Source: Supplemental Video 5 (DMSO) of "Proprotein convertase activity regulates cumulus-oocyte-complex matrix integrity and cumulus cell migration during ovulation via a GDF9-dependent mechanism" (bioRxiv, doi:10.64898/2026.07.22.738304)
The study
The authors culture cumulus-oocyte complexes (COCs: an oocyte surrounded by cumulus cells) from hormone-primed CD-1 mice and test what proprotein convertases, a family of protein-cutting enzymes, do in the cumulus cells, using a pan-inhibitor (PCI) and recombinant GDF9, an oocyte-secreted factor.

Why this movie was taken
It belongs to the experiment culturing COCs with or without PCI and with or without GDF9. This file is labelled DMSO, the vehicle control; the label mentions neither PCI nor GDF9. Brightfield (grey), no fluorescent marker. Eight panels, Well 1 to Well 8, each one COC in a round microwell of an EmbryoScope+ time-lapse incubator, in maturation medium with serum and EGF at 37°C. Printed clock 0.4 h to 15.8 h over 69 frames, about 14 min apart on average (the methods state imaging every 10 min). No scale bar.

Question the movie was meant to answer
How do the size, shape and arrangement of vehicle-treated COCs and their cumulus cells behave over the culture, as a comparison for the treated groups?

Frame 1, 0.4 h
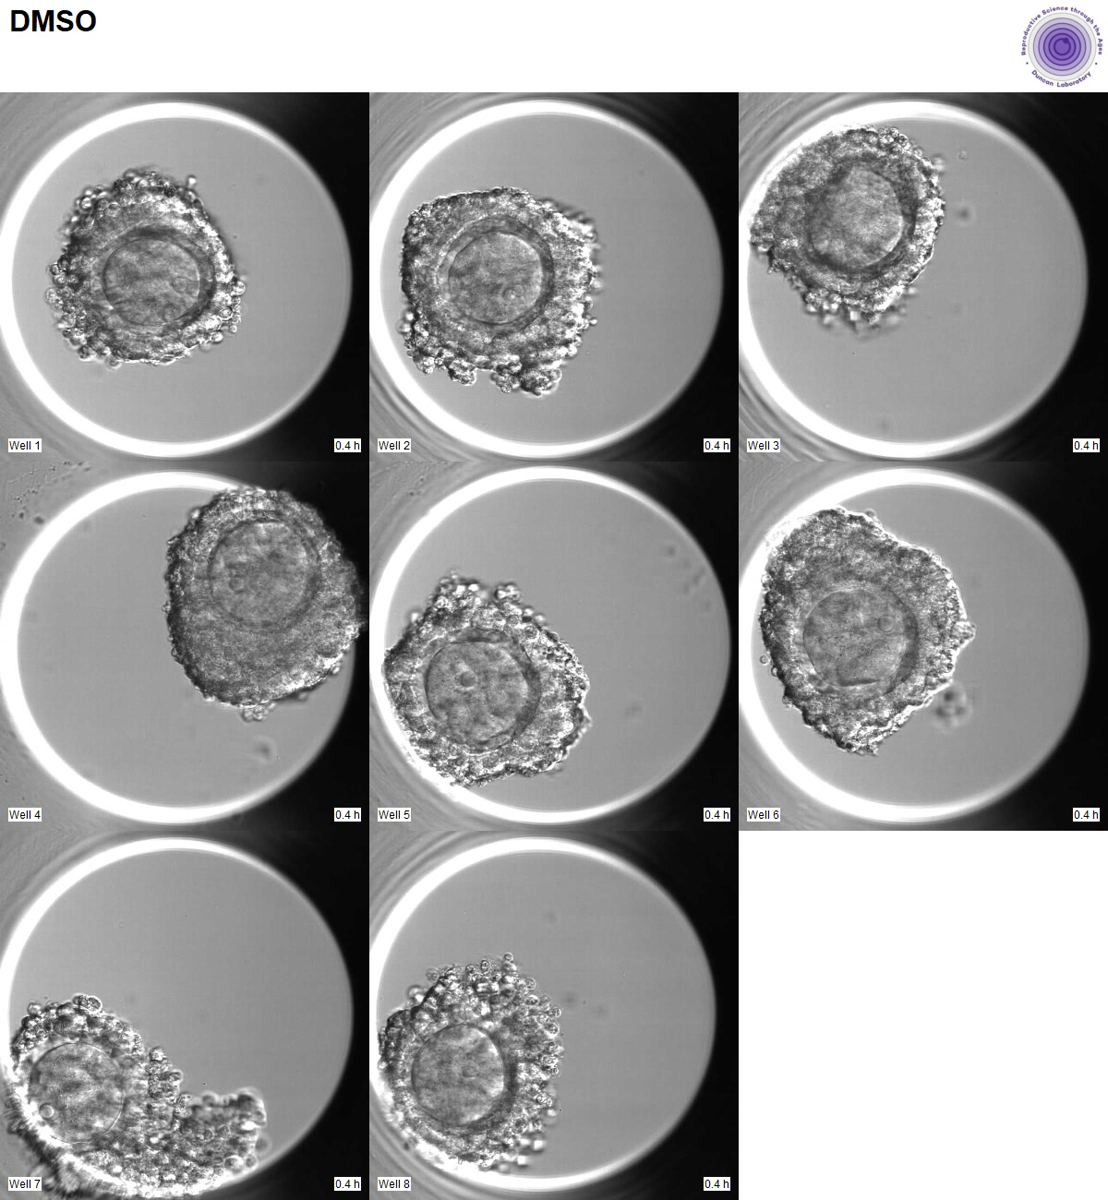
Each well holds one oocyte, enclosed in its zona pellucida and wrapped in somatic cumulus cells, which in the ovary feed it and help hold it in meiotic arrest through gap junctions on processes that cross the zona. From other work, EGF-receptor signalling in cumulus cells, together with oocyte factors such as GDF9, switches on *Has2*, *Ptgs2*, *Tnfaip6* and *Ptx3*. The cells then secrete hyaluronan, and serum-derived heavy chains of inter-alpha-inhibitor, transferred by TSG-6 and tied together by pentraxin-3, help cross-link it into an elastic gel that pushes them apart (PMC4661386): cumulus expansion. Proprotein convertases could matter because they cut precursors such as pro-GDF9 and matrix-remodelling proteases into mature forms. With these enzymes uninhibited, the DMSO complexes show the baseline response to EGF and serum.

At 0.4 h the complexes are essentially unexpanded. In Wells 1–6 the cumulus cells pack tightly against the zona, with little space between them and a sharp outer border, so little matrix has probably built up yet. The complexes do not start identical: Well 4 carries a thick cumulus mass on one side of its oocyte, while the cells in Wells 7 and 8 are rounder and looser, with a trailing sheet in Well 7, perhaps from handling during isolation.

The oocytes probably still hold their germinal vesicle. A small refractile sphere, sized and shaped like the single large nucleolus of a prophase-arrested mouse oocyte, is plain in Well 5 and discernible in Wells 2, 4, 6 and 8, more faintly in Well 1; the nuclear envelope itself is not resolved.

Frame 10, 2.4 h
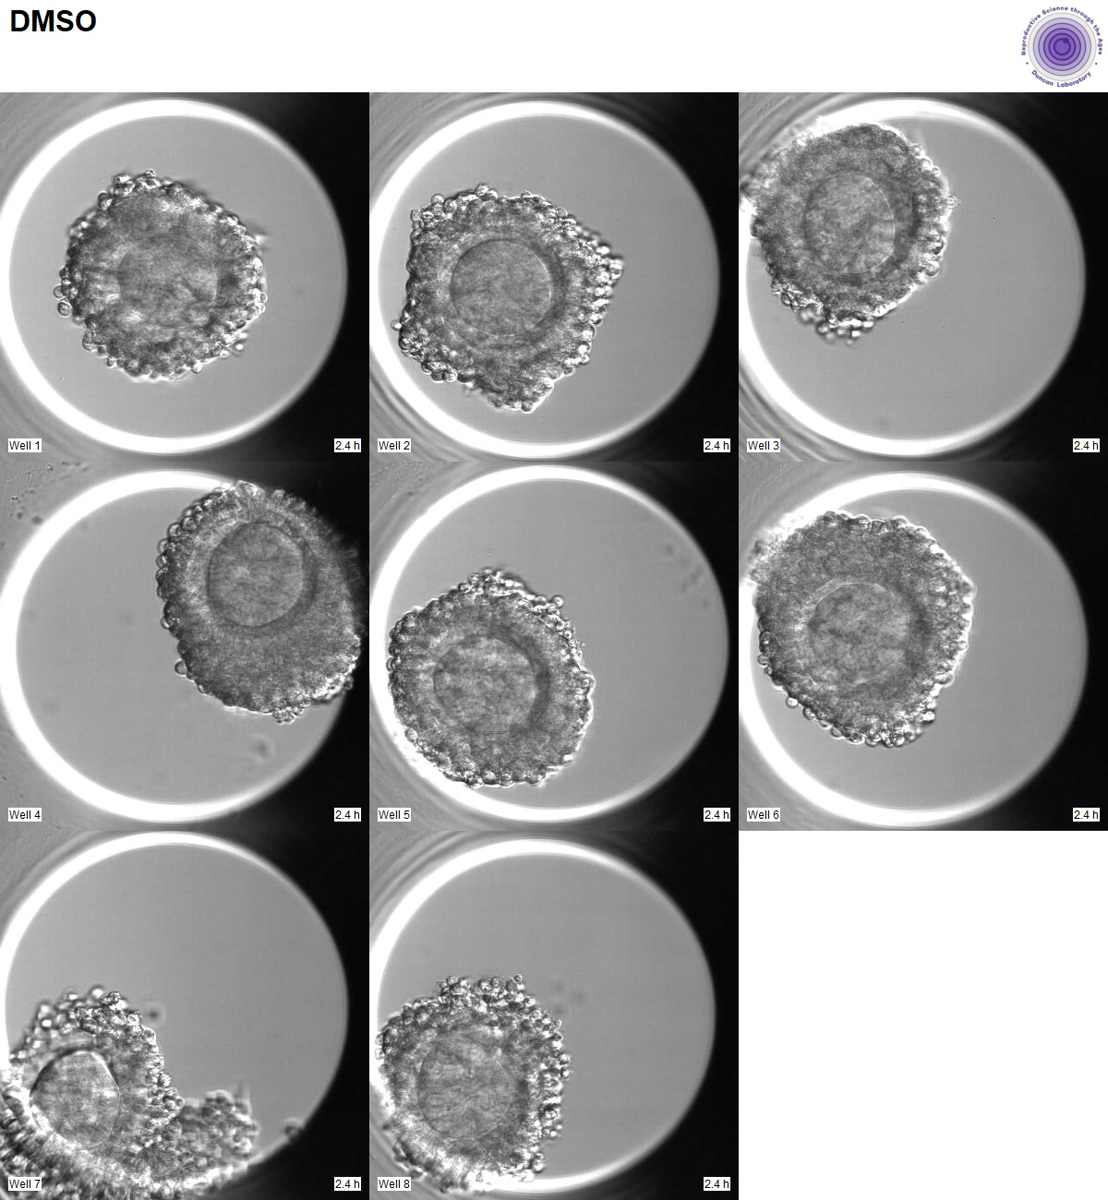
The cumulus cells are remodelling their contacts and rounding up, but the complexes have barely expanded. In Wells 2, 4, 5 and 6 the ragged outer layer becomes a more even rim of bead-like cells. Wells 1 and 2 widen slightly, while the others change little in extent and the inner cells stay packed around the zona. The cells are probably loosening their flattened attachments and shifting their cortical actin as EGF signalling starts. Two hours is early for much hyaluronan gel: in other mouse COC work, *Has2* induction comes first and visible expansion follows over later hours. Settling in culture could also smooth the outline.

The oocytes are meanwhile probably resuming meiosis. The nucleolus-like spheres disappear from one oocyte after another: they are last seen at about 0.6–0.8 h in Wells 1, 2, 5, 6 and 8 and at about 1.5 h in Well 4, and none is discernible by 1.7 h. This fits germinal vesicle breakdown, when the nuclear envelope and nucleolus come apart, and the study's own denuded oocytes do this at about 1 h. Rotation or focus could hide one sphere, but is less likely to hide six within about an hour. The Well 7 sheet remains attached, without spreading.

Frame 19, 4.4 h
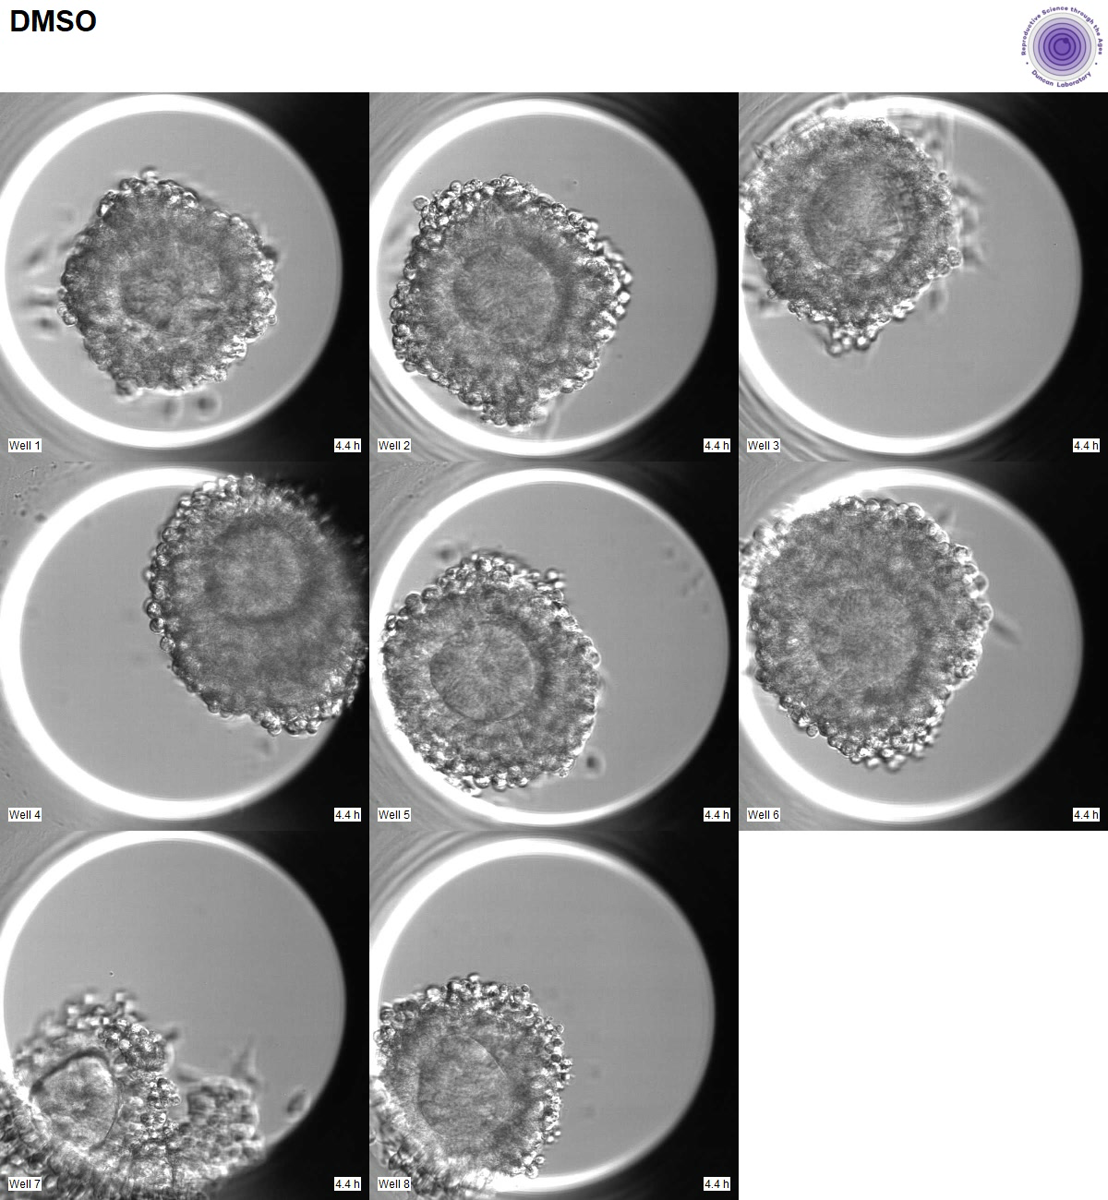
Two behaviours now run together: the cumulus mass begins to swell, and some of its cells crawl out. Wells 2, 4, 5 and 6 enlarge gradually and modestly on most free sides, with a rim of rounder, more separate cells. This fits early hyaluronan gel building up between cells, since swelling continues beyond the initial rounding, though the inner layers remain dense. Well 8 barely changes.

Elongated cells or processes appear beyond Well 3's rim from about 2.8 h and around Well 1 from about 3.1 h, then on several sides; a single spindle leaves Well 6 at about 4.2 h and a few loose bodies lie beside Well 5 by 4.4 h. They are blurred and dark, so probably lie on the well floor below the focal plane, where cells gripping the substrate could spread by actin-driven protrusion. In other mouse work, an ovulatory stimulus makes complexes transiently adhesive and migratory (PMC10628455), but simple plating in serum could look the same. The Well 7 sheet now sends out pointed extensions too.

Several oocyte outlines blur, perhaps because the thickening cumulus scatters light or shifts the oocyte's focus, so later meiotic progress stays unreadable.

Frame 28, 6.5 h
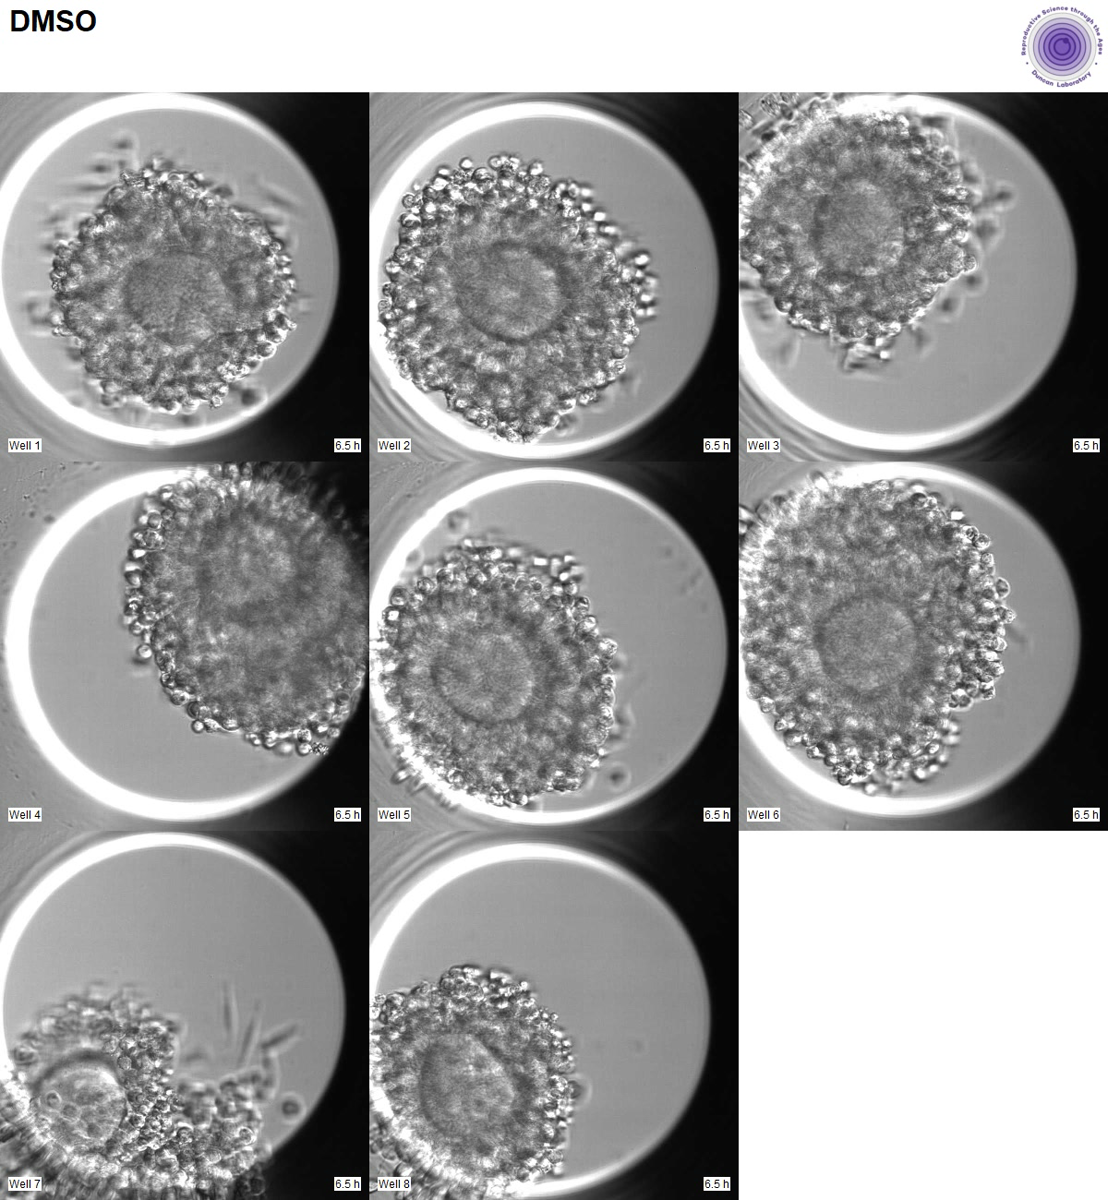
Expansion is now reaching deeper into the cumulus instead of only loosening its rim. Wells 1, 2, 5 and 6 keep enlarging gradually, Wells 1 and 2 by roughly a tenth or more in width. Their evenly dense middle layers become mottled as individual cells separate, which fits hyaluronan gel accumulating between cells and pushing them apart, although the matrix itself is invisible here. Well 4's free border also moves clearly outward while its thick inner mass stays dense, and Well 8 only begins to swell. Well 6 bulges unevenly, leaving a notch, so cohesion or matrix probably varies around one complex.

Outgrowth continues in parallel. More elongated cells surround Well 1, and the Well 7 sheet extends long spindle-shaped cells or processes, as substrate-gripping cells would. Spreading is already unstable elsewhere: Well 6's single crawler rounds up at about 4.7 h and is a spindle again by 5.1 h before the swelling rim closes on it, and several cells beside Well 3 become rounder by 6.5 h. Outgrowth is sparse in the strongly swelling Well 2, so the two behaviours are at least partly separable.

Oocyte outlines in Wells 1, 2 and 6 are clearer again, so the earlier blur was probably focus rather than lasting scatter from thicker cumulus; later meiotic progress remains unreadable.

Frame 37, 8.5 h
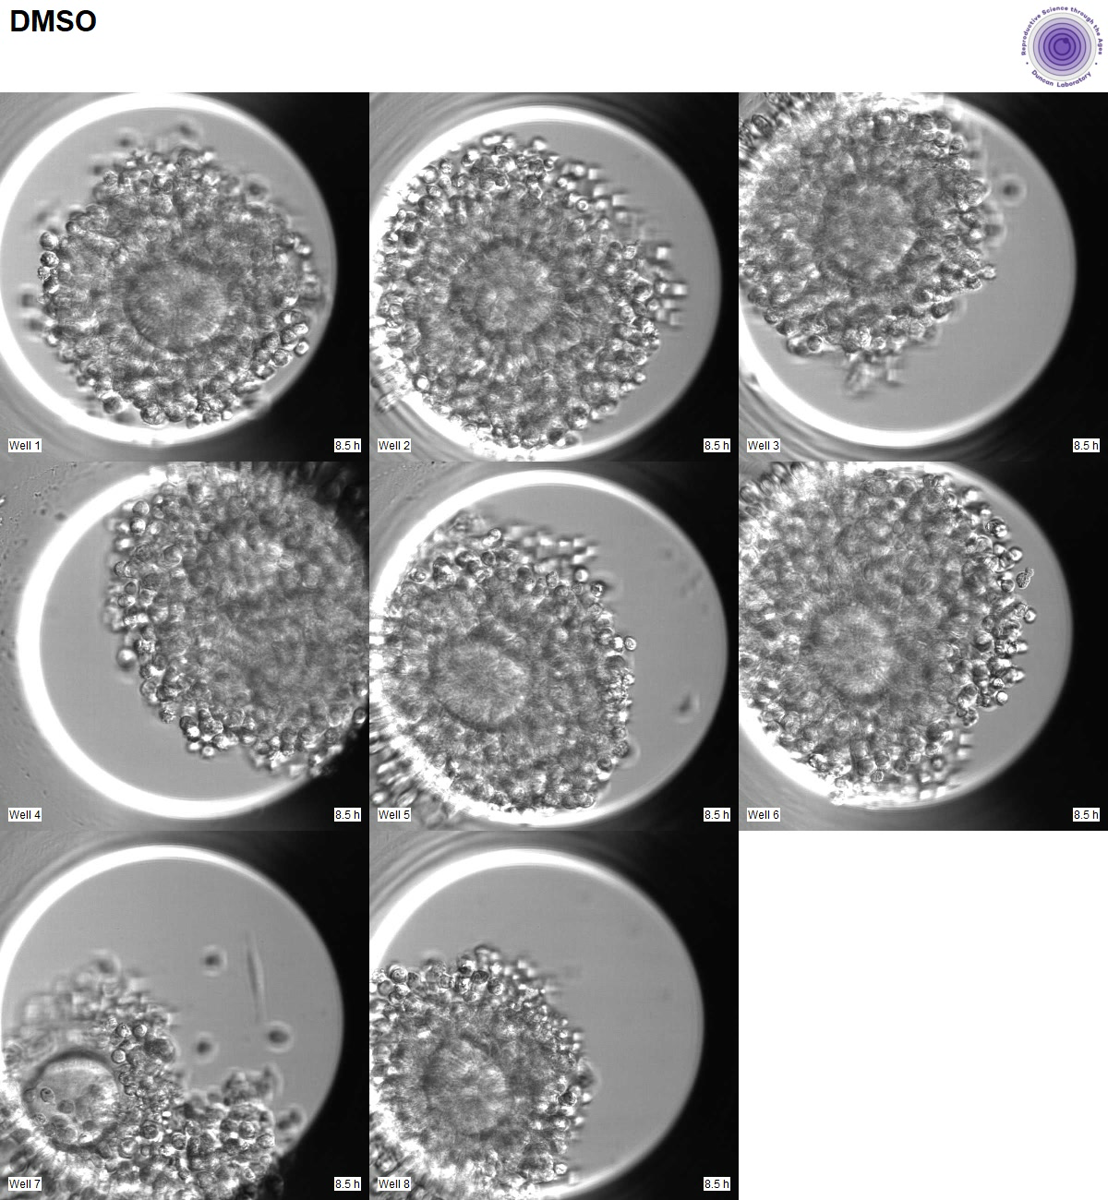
The cumulus cells keep expanding while most of the crawling cells give up their spread shape. Wells 1, 2 and 6 widen further, Well 1 by about a tenth. Well 4's rim continues outward and its dense inner mass becomes mottled, and Well 8, the late starter, now clearly swells. Individual cells stand out more through the outer and middle layers, as continued hyaluronan gel build-up would produce; cells nearest the zona stay crowded.

From about 6.9 to 7.6 h, the elongated cells beside Well 7's sheet largely give way to isolated round bodies, leaving one long spindle, and Well 1's fringe does likewise. Well 3's outgrowth also rounds up; the advancing mass reaches most of these cells, but one stays as a lone round body just ahead of the rim. These cells probably release their substrate grip and retract, perhaps as signalling relaxes their actin or a hyaluronan coat weakens adhesion; death or division cannot be excluded. Steady plating in serum explains this reversal less well.

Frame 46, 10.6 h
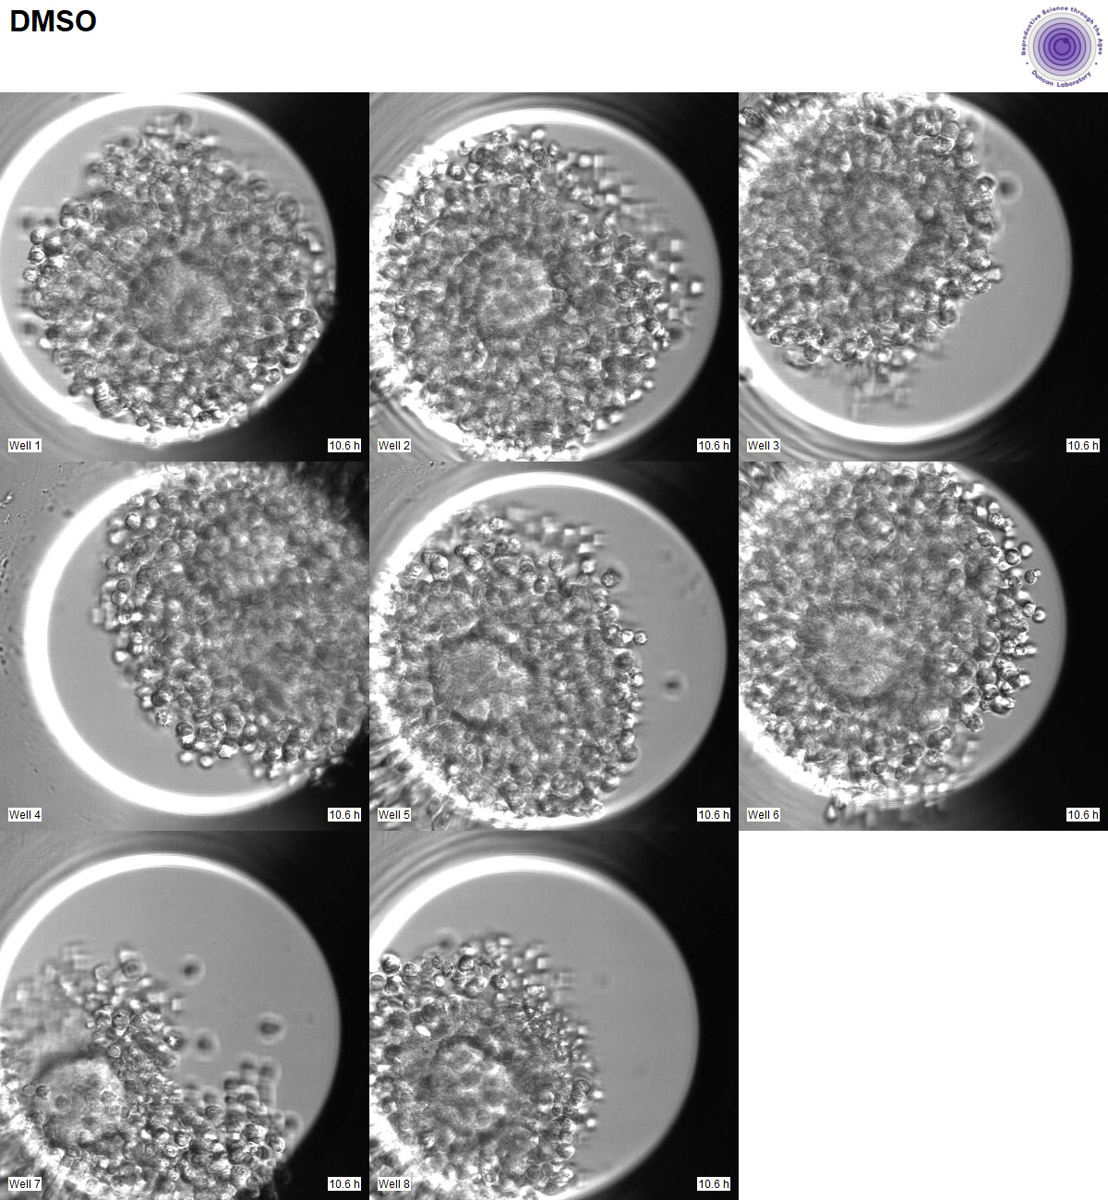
The cumulus cells keep spreading apart, and the expansion is now deep as well as wide. Well 1 widens by somewhat under a tenth and nearly fills its microwell, so its wall may soon limit further spread. Well 8 is catching up, gaining roughly 15% in visible area, while Wells 4, 5 and 6 gain smaller margins. Beyond Well 3's sharp rim, refractile round cells still joined to the mass lie out of focus on the opposite side from the floor cells; they probably belong to expanded cumulus overhanging above the focal plane. Well 4's once-dense mass resolves into beaded cells well inward from its rim. Separate round cells now show over the oocyte's face in Wells 2, 3 and 8, as a few already did in Well 7, suggesting that cells nearer the zona are loosening too, although a focus change could contribute. Continued hyaluronan build-up and swelling fit this slow, cohesive spread: most cells still move as one mass, as a cross-linked gel would hold them.

Well 7's last long free spindle collapses by 9.0 h into a second round body beside an earlier one, which strengthens the case for lost substrate grip. A thin elongated cell along its side cluster has also shortened by 10.6 h, and the cluster opens into looser cells. No polar body is discernible.

